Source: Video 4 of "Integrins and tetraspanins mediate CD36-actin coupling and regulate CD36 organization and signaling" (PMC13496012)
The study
The authors use live and fixed TIRF imaging of human telomerase-immortalized microvascular endothelial (TIME) cells to ask whether the receptor CD36, which has very short intracellular ends, is linked to the actin layer under the plasma membrane through partner proteins. They compare wild-type CD36 with a point mutant, G12V, in its N-terminal transmembrane domain.

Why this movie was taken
It shows the actin detection and tracking step of the analysis. Cells stably express low levels of mNeonGreen-actin, so cortical actin appears as fluorescent speckles (greyscale). Left: cell expressing wild-type Halo-CD36 (label "Actin-WT"); right: cell expressing Halo-CD36 G12V ("Actin-G12V"). CD36 itself, imaged in another channel, is not shown. Red circles and triangles are primary and secondary speckle detections; red lines are speckle tracks. There are 11 frames, 5 s apart, with a printed clock from 0 to 50 s, at 37°C. Each panel is a zoomed area of 8.1 × 8.1 µm; no scale bar.

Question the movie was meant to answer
How are cortical actin speckles distributed, and how do they move and persist over time, in cells expressing each form of CD36?

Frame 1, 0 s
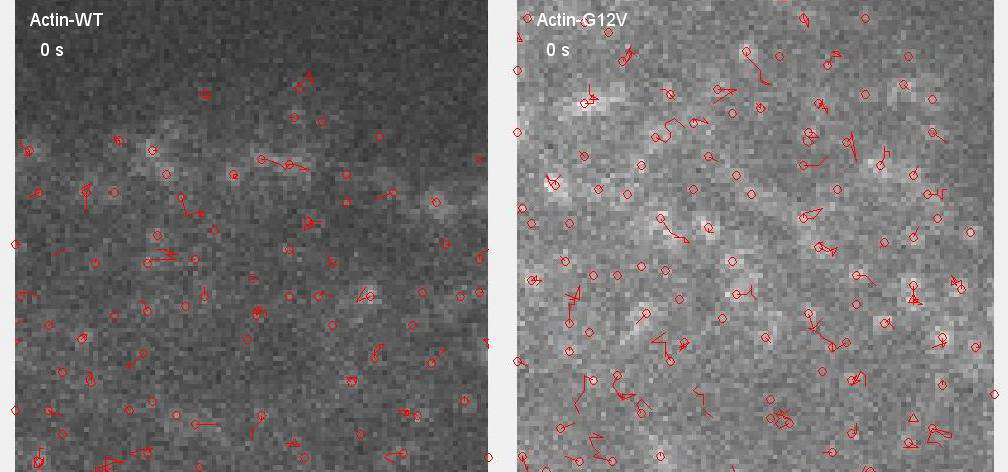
The endothelial cell's cortex is a thin actin meshwork under the plasma membrane, constantly rebuilt as filaments polymerize, disassemble and are pulled by myosin. Because only a small fraction of actin carries mNeonGreen, chance clusters of labelled subunits become speckles: in general, their appearance reports assembly, their loss disassembly, and their motion filament transport, although noise and focus can mimic the first two. CD36, a receptor for thrombospondin-1 and lipids, has tails too short to bind much directly, so any link to this meshwork probably runs through partner proteins. G12V tests whether the N-terminal transmembrane domain recruits them.

At this moment both cells have a cortex of scattered, faint speckles rather than thick stress fibers. In the wild-type cell, actin thins out and detections become rare toward the dark region, which a wider view of this cell shows to lie outside it, and brighter patches line the margin. The G12V cell's cortex fills its field, with one sparser side. Its brighter look carries no biology, because the display appears to be scaled separately for each panel and frame. Tracks already drawn at 0 s must include positions from other times; most span well under a micron and bend or double back, suggesting locally confined actin rather than fast coherent flow. Many speckles have no visible track, consistent with brief or nearly stationary ones.

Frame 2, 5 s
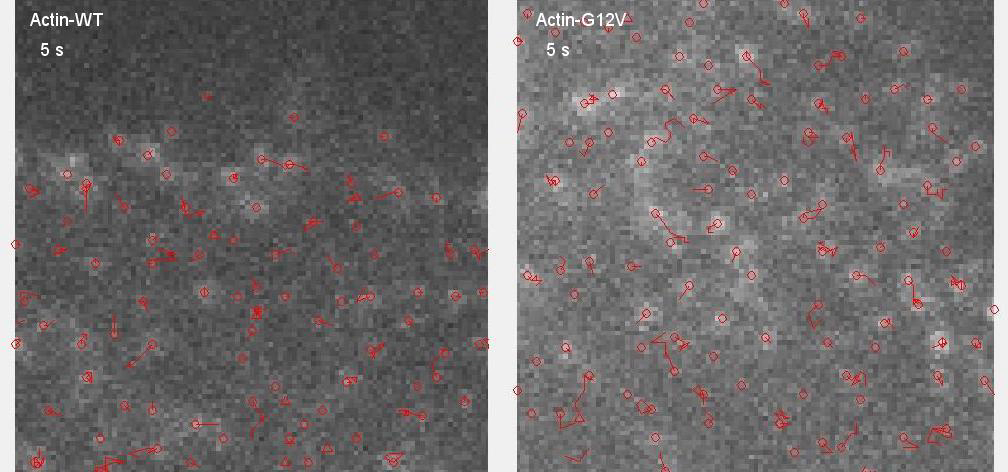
Over these 5 s the cortex of both cells turns over speckle by speckle while its overall layout holds, as expected if filaments assemble and disassemble locally. In the G12V cell some speckles stay put, while several others shift about 0.1-0.3 µm. Near neighbours head different ways, which argues against a fast shared flow carrying this area, though a slow drift of a few tens of nanometres per interval would be hidden. Other speckles lose their detection, including a bright one, and untracked ones appear. Disassembly and assembly would do this, but so would dim speckles crossing the detection threshold, and the longest steps may link two different speckles.

In the wild-type cell, patches near the margin brighten and fade while two neighbouring speckles there barely move, so remodelling there need not mean transport. Well inside the margin, the brightest speckle loses almost half its contrast in place.

Tails now end where speckles sat at 0 s, so the tracks drawn at 0 s probably record earlier positions. One interval cannot separate G12V from wild type.

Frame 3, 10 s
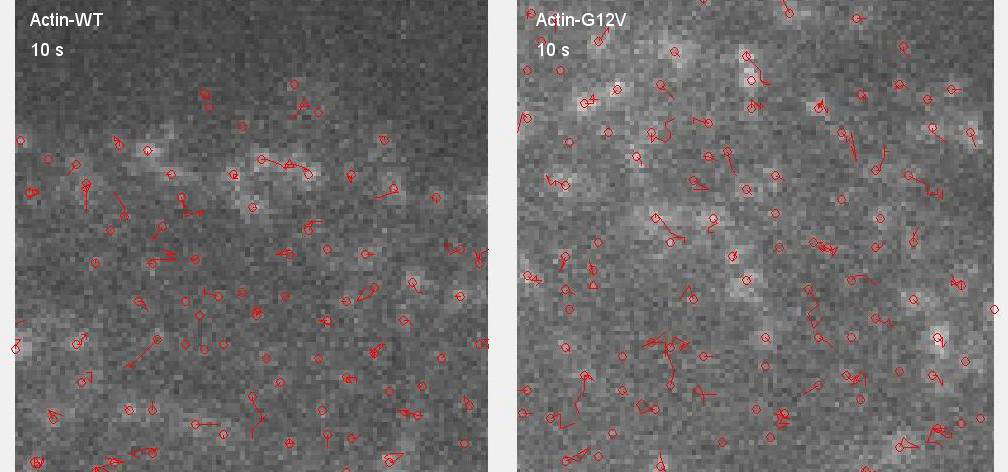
The G12V cell's cortical speckles jostle rather than travel, as expected for actin held in a local meshwork. Several shift only about 0.1 µm, and one with a long earlier track has nearly stalled while its neighbour has not moved. At least three others step about 0.25-0.3 µm and turn back on their last step, which again argues against fast shared flow; filament fluctuation, shifting myosin pulls or mistaken links could each cause such reversals.

Turnover continues alongside. In the G12V cell a tracked pair and an isolated bright speckle lose detection, while a bright speckle appears just beside a persisting one, probably by local assembly, though movement into the evanescent field would look the same. In the wild-type cell, the interior speckle that halved at 5 s is now gone.

Near the wild-type margin, the two paired speckles still hold position as actin brightens right beside them and a patch farther along fades. Detections scattered toward the dark region are too faint to show the margin advancing. The two cells remain qualitatively alike.

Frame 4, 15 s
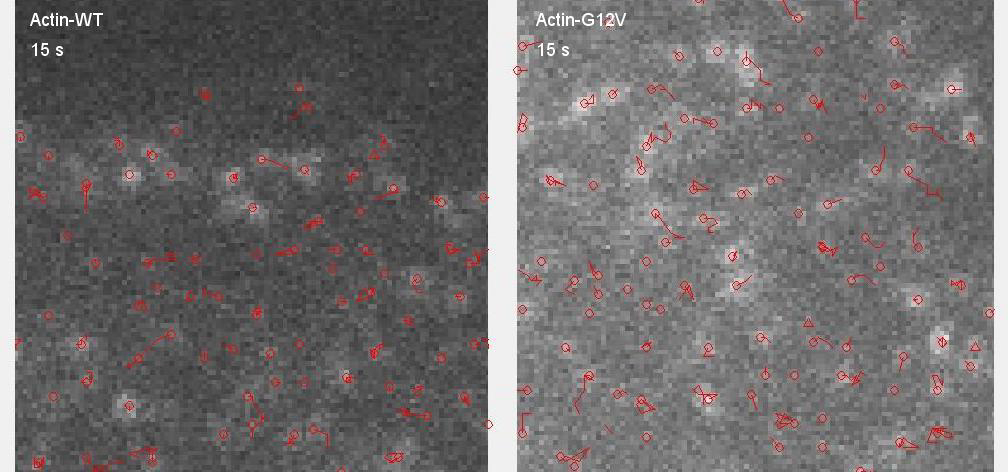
Both cells keep rebuilding their cortex in place. In the wild-type cell, a speckle well inside the margin that had emerged at 10 s brightens by about half again without leaving its spot, and a patch near the margin rises more than threefold, most simply by local assembly. In the G12V cell, a bright speckle appears where actin was dim 5 s earlier, while diffuse actin on the field's sparser side drops relative to the rest, so that bit of cortex is thinning or lifting from the coverslip. The wild-type pair near the margin still barely moves.

The G12V cell's long-tracked speckle stays stalled, shifting about 0.1 µm, and the bright speckle inward of it holds still while its neighbour moves about 0.2 µm, as if the meshwork gives locally. Nearby, a tangle of tracks largely ends together. The actin there was dim throughout, so disassembly is possible, but false links among faint detections are at least as likely.

One faint wild-type speckle continues about 0.25 µm along its earlier direction, so confinement is not universal, if that link is real. No clear difference between the cells has emerged.

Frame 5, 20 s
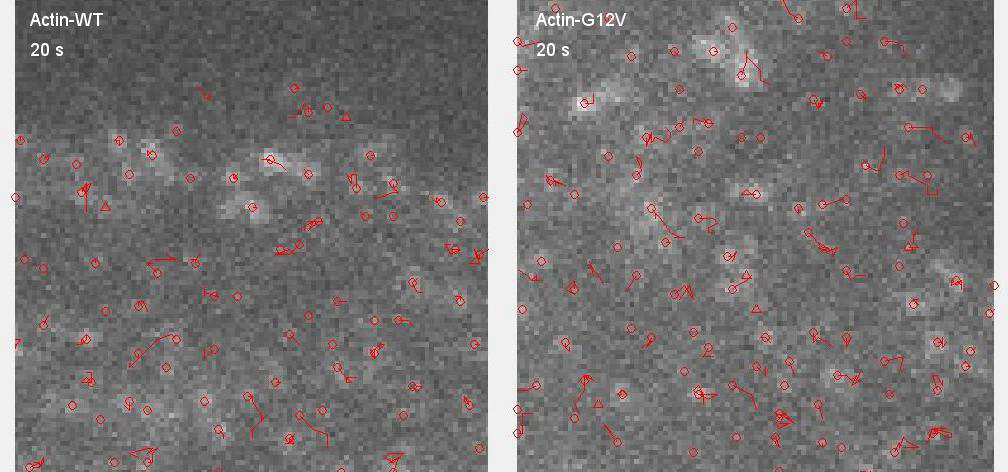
Some actin that brightened earlier proves short-lived. In the wild-type cell, the speckle well inside the margin that peaked at 15 s falls to less than half its contrast almost in place but does not vanish, which fits brief extra assembly on a site that survives, though movement within the evanescent field would look the same. Near the margin one patch dims while a speckle further along doubles in brightness with only a 0.15 µm shift, and the stable pair has not moved.

In the G12V cell, most bright speckles on the field's sparser side are now gone, extending the thinning seen there at 15 s, and the speckle that appeared elsewhere at 15 s has faded. The long-tracked speckle creeps another 0.1 µm the same way, so it is slowed rather than stopped. The bright speckle inward of it and its neighbour each shift about 0.1 µm and dim together, as if one patch of meshwork were thinning or leaving focus. Another spot brightens and resolves into two detections, so its 0.25 µm "step" may be new actin beside old.

A few tracks in both cells now lack a current detection, possibly bridged gaps, so lost detection need not mean disassembly.

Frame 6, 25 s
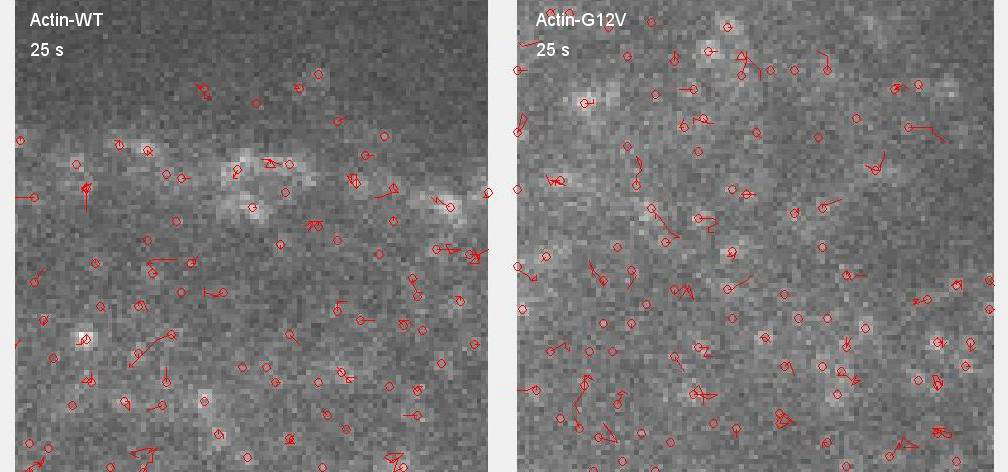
The G12V cell's cortex as a whole holds its actin, but its sparser side stays depleted: several tracks there end together, including a long one. Elsewhere some bright spots dim while others gain, so this looks like local thinning, or local lifting from the coverslip, rather than a loss of focus across the field. Among surviving speckles, two long-tracked ones hold position while another goes back about 0.2 µm along its last step. The spot that split into two detections at 20 s fades, and its track returns to the earlier position, so that "step" was probably a link between separate actin clusters or a fluctuation, not transport.

In the wild-type cell, a speckle well inside the margin nearly doubles in brightness in place. Actin has been detectable at this site since 0 s, so this is a burst of assembly or closer contact with the coverslip at an existing site. Along the margin, actin reaches its strongest so far, forming a nearly continuous band about 2 µm long, and a patch farther along brightens with a shift of about 0.2 µm. The margin itself does not visibly move. The local G12V loss comes from one area of one cell, so it cannot be attributed to the mutation.

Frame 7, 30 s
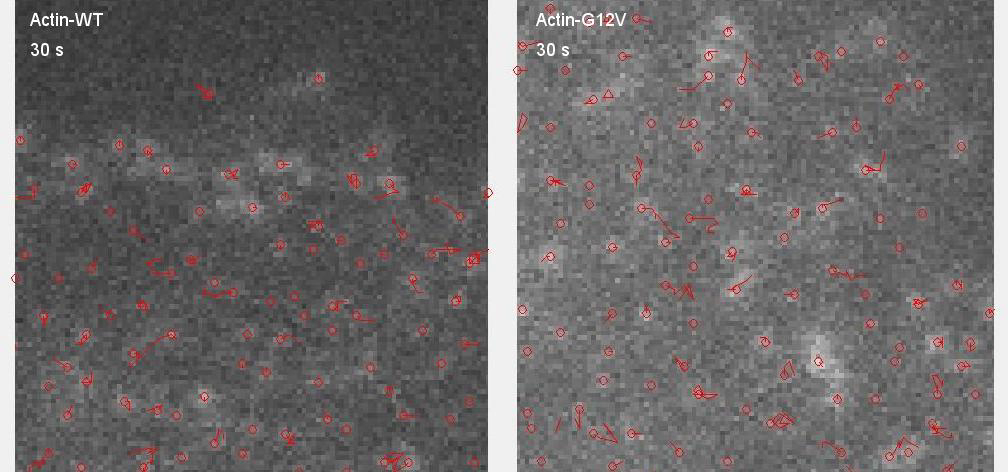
Actin again brightens and fades locally in both cells, with little transport. In the G12V cell, a patch that was faint and already elongated at 25 s doubles in peak contrast to become the brightest actin in the field, about 1.2 µm long, while its two detections barely shift. A local burst of assembly would do this, as would that bit of cortex moving closer to the coverslip. The sparser side remains depleted of bright speckles, so losses and gains are local to different parts of one cortex. Several tracked speckles shift 0.15-0.25 µm in opposing directions, again without fast shared flow.

In the wild-type cell, the speckle that flared at 25 s returns within 5 s to about its earlier contrast, almost in place, and the patch that brightened along the margin falls back too. Another bright speckle nearby gains slightly, so this loss is local. A long-tracked speckle holds still. Faint actin about 1.5 µm beyond the main margin patches, first evident at 25 s, strengthens, so a thin part of the cell probably extends farther than I assumed.

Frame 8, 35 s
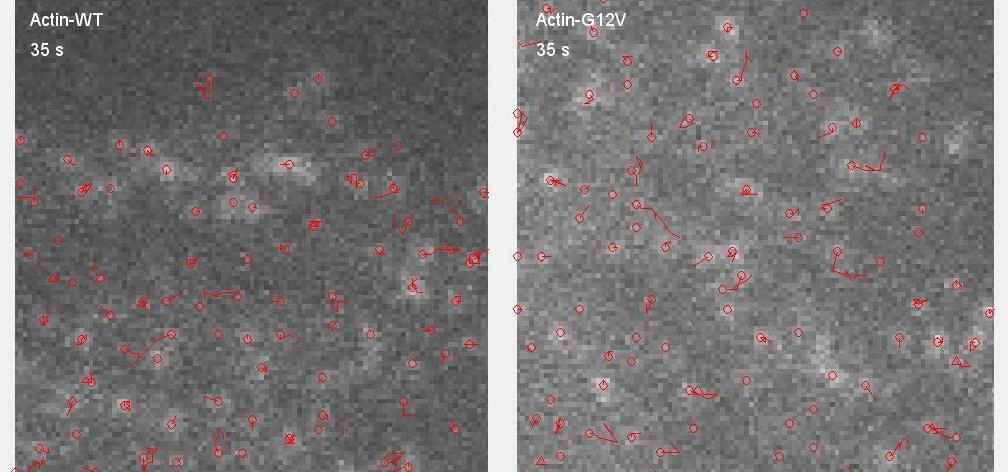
Actin assembled in a burst is being partly lost again in the G12V cell: the elongated patch that peaked at 30 s loses about 40% of its peak contrast within 5 s but stays in place as an elongated patch. Its two detections are replaced by others at its edge with no visible link to them, so the patch partly disassembled or sank in the evanescent field rather than travelling. Nearby, one tracked speckle becomes two about 0.4 µm apart, drawn as a fork. Filaments could be separating, but new actin beside old is as likely. The long-tracked speckle creeps only about 0.1 µm, another turns sharply over about 0.3 µm, and several tangled tracks end on dim actin.

In the wild-type cell, actin brightens along the margin with a shift of at most about 0.15 µm, and a dim speckle further in brightens almost in place. The bright speckle that kept its contrast at 30 s has now lost half of it. Wild-type and G12V cortex still share the same pattern of local remodelling.

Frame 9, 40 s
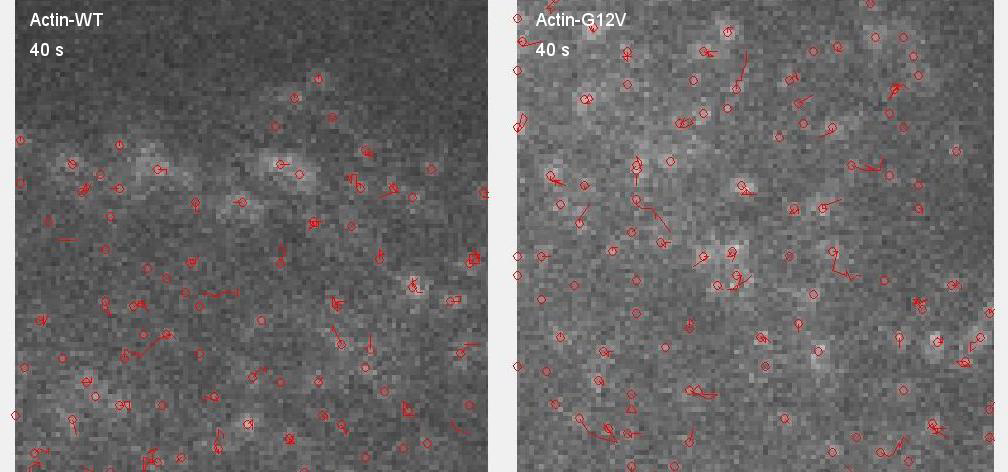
The G12V cell's cortex keeps recycling actin at existing sites. The two branches of the fork persist, each shifting about 0.1 µm the same way and staying about 0.35 µm apart while actin around them brightens. They now look like two neighbouring clusters in one piece of meshwork, not filaments pulling apart. What is left of the elongated patch narrows to a compact speckle at one end; surviving filaments or fresh assembly could explain it. The long-tracked speckle again creeps about 0.1 µm, while an isolated bright one dims almost in place.

In the wild-type cell, actin along the margin roughly holds its level without the margin advancing. One patch gains a second detection about 0.35 µm away, whereas three nearby detections reduce to one, probably through local remodelling or unresolved clusters. The speckle further in that brightened at 35 s stays bright and still, so that gain is lasting, while two tracks near it end on faint actin. Deeper in the cell, a speckle flares where actin was barely detectable. Both cells still favour local turnover over fast shared flow.

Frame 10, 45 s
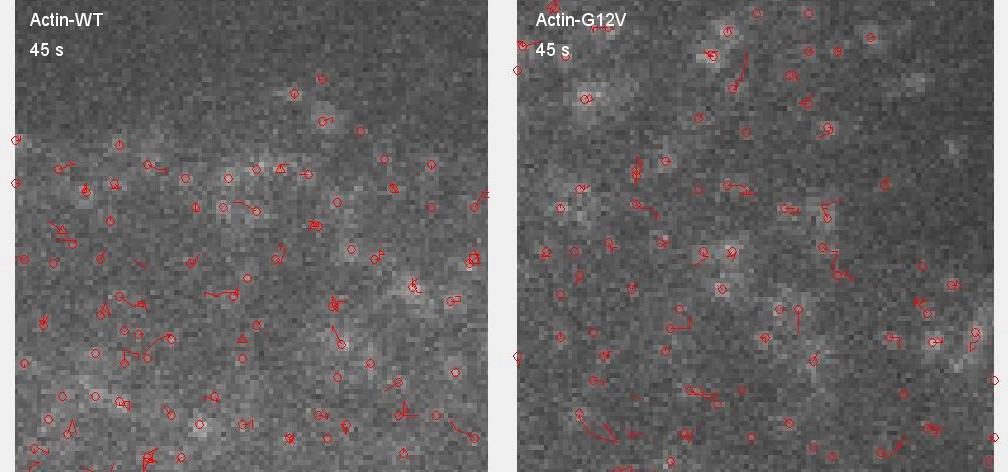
The cortex in both cells keeps turning over actin more than it relocates it. In the wild-type cell, the margin patches dim and break into dispersed detections, a real loss because actin further in holds its level. The flare deeper in the cell has vanished, while a speckle about 0.8 µm away brightens as a separate site. A faint speckle beyond the main margin patches brightens with a shift of only about 0.15 µm, probably through local assembly in the thin periphery, and the bright speckle further in holds still.

In the G12V cell, several patches gain contrast, including two bright ones that nearly double or strengthen, and actin returns along the elongated patch. The darker background is probably display scaling, not loss of diffuse actin. Several central speckles step about 0.1-0.2 µm the same way, one of them dimming sharply, yet a bright neighbour stays put and others move oppositely. That suggests a local pull or fluctuation within the meshwork rather than fast flow, and still does not distinguish the mutant.

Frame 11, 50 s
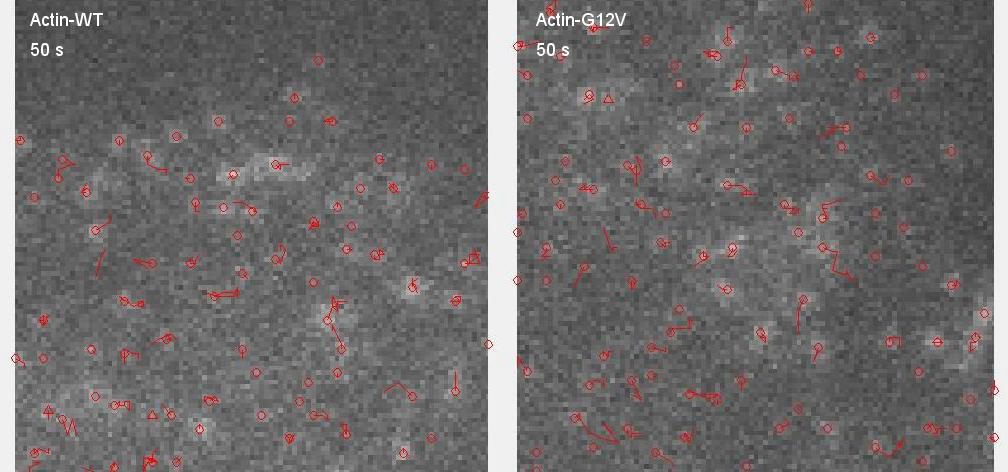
Both cells end as they began, remaking cortical actin locally without a fast shared flow. In the wild-type cell, the centre of the margin regains an elongated band, roughly 1.5 µm long and parallel to the margin, where a band has stood on and off since 0 s. It is weaker than at 25 s, and the margin flanks stay dim. Renewed assembly or bundling is likely, though closer contact with the coverslip could look the same. A nearby patch farther out fades, the margin does not advance, two new speckles brighten in the interior, and the bright speckle further in holds still again.

In the G12V cell, diffuse actin brightens around the central speckles relative to the rest of the field, while the sparser side stays depleted. Several central speckles shift 0.1 µm or less as a new detection appears among them. Others step about 0.2-0.3 µm in differing directions, and those on faint actin may be mislinked.

Over 50 s the speckle pattern decays at nearly the same rate in both cells: its correlation falls from about 0.6 across 5 s to 0.35 across 20 s and 0.2 across 50 s. Beneath the jostling, the G12V pattern as a whole creeps about 0.1 µm per 20 s and the wild-type pattern less, through slow cortical flow or stage drift. These two small areas reveal no difference that can be assigned to the mutation, and without the CD36 channel they cannot test its coupling to actin.

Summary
Under the endothelial plasma membrane, a thin actin meshwork is continually rebuilt. Sparse mNeonGreen-actin makes this visible as speckles whose appearance, loss and motion can report assembly, disassembly and filament transport. In both cells, remodelling was mostly local over 50 s, and much of it was fluctuation at sites that persisted. Wild-type speckles inside the margin peaked at 15 and 25 s and fell back within about 5 s without vanishing; another brightened at 35 s and stayed bright. Margin actin was strongest at 25 s, had weakened by 45 s and partly returned as a band at 50 s, without the margin advancing. In the G12V cell, an elongated patch peaked at 30 s, lost about 40% of its contrast by 35 s and was evident again at 45 s, while the sparser side of the field lost most bright speckles by 20 s and did not recover. Single steps of 0.2-0.3 µm pointed in different directions, and some were probably false links. Local assembly and disassembly explain most of this, but contact with the coverslip, noise and detection threshold could mimic part of it. Overall brightness changes between frames are not evidence of actin gain or loss, because the display appears to be rescaled frame by frame.

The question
The movie answers partly. Speckles are scattered through both cortices; in the wild-type cell they line the margin, beyond which lies cell-free space apart from a thin extension, whereas the G12V field has no clear margin. Most move little per interval and without fast shared flow. Across many frames, however, the G12V pattern creeps together about 0.1 µm per 20 s, and the wild-type pattern only about 0.02 µm. Persistence is alike: the pattern's correlation drops from about 0.6 across 5 s to 0.35 across 20 s and 0.2 across 50 s in both. Individual lifetimes remain uncertain because detections are faint and links ambiguous, and tracks drawn at 0 s probably began earlier. One small area per cell cannot establish or exclude a mutant effect, and CD36-actin coupling cannot be judged here.

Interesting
1. Wild-type actin is held along a margin that stays put, peaking at 25 s and weakening by 45 s while interior actin changes little. Assembly balanced by disassembly or retraction, or changing contact with the coverslip, could do this. Confidence is moderate for the change, low for its cause. Imaging a membrane marker and Arp2/3 in two-colour TIRF, with and without CK-666, would test it.

2. Some actin sites endure or recur: a G12V patch bright at 0-25 s weakens at 30-40 s and is strong again at 45 s, and a wild-type speckle stays bright and nearly still at 35-50 s. Adhesions or membrane-bound nucleators could anchor assembly there. Confidence is high for persistence, low for anchoring. Co-imaging paxillin and testing recurrence against randomized positions would help.

3. The G12V pattern creeps slowly as a whole, about 0.3 µm/min, away from the sparser side of its field. In PtK1 cells the lamella flows at about 0.6 µm/min, slowed by blebbistatin, with scattered assembly and disassembly spots (PMC3410878), so slow myosin-driven flow is plausible; stage drift could look the same. Confidence is moderate for the shift, low for its cause. Fiducial beads and blebbistatin would test it.

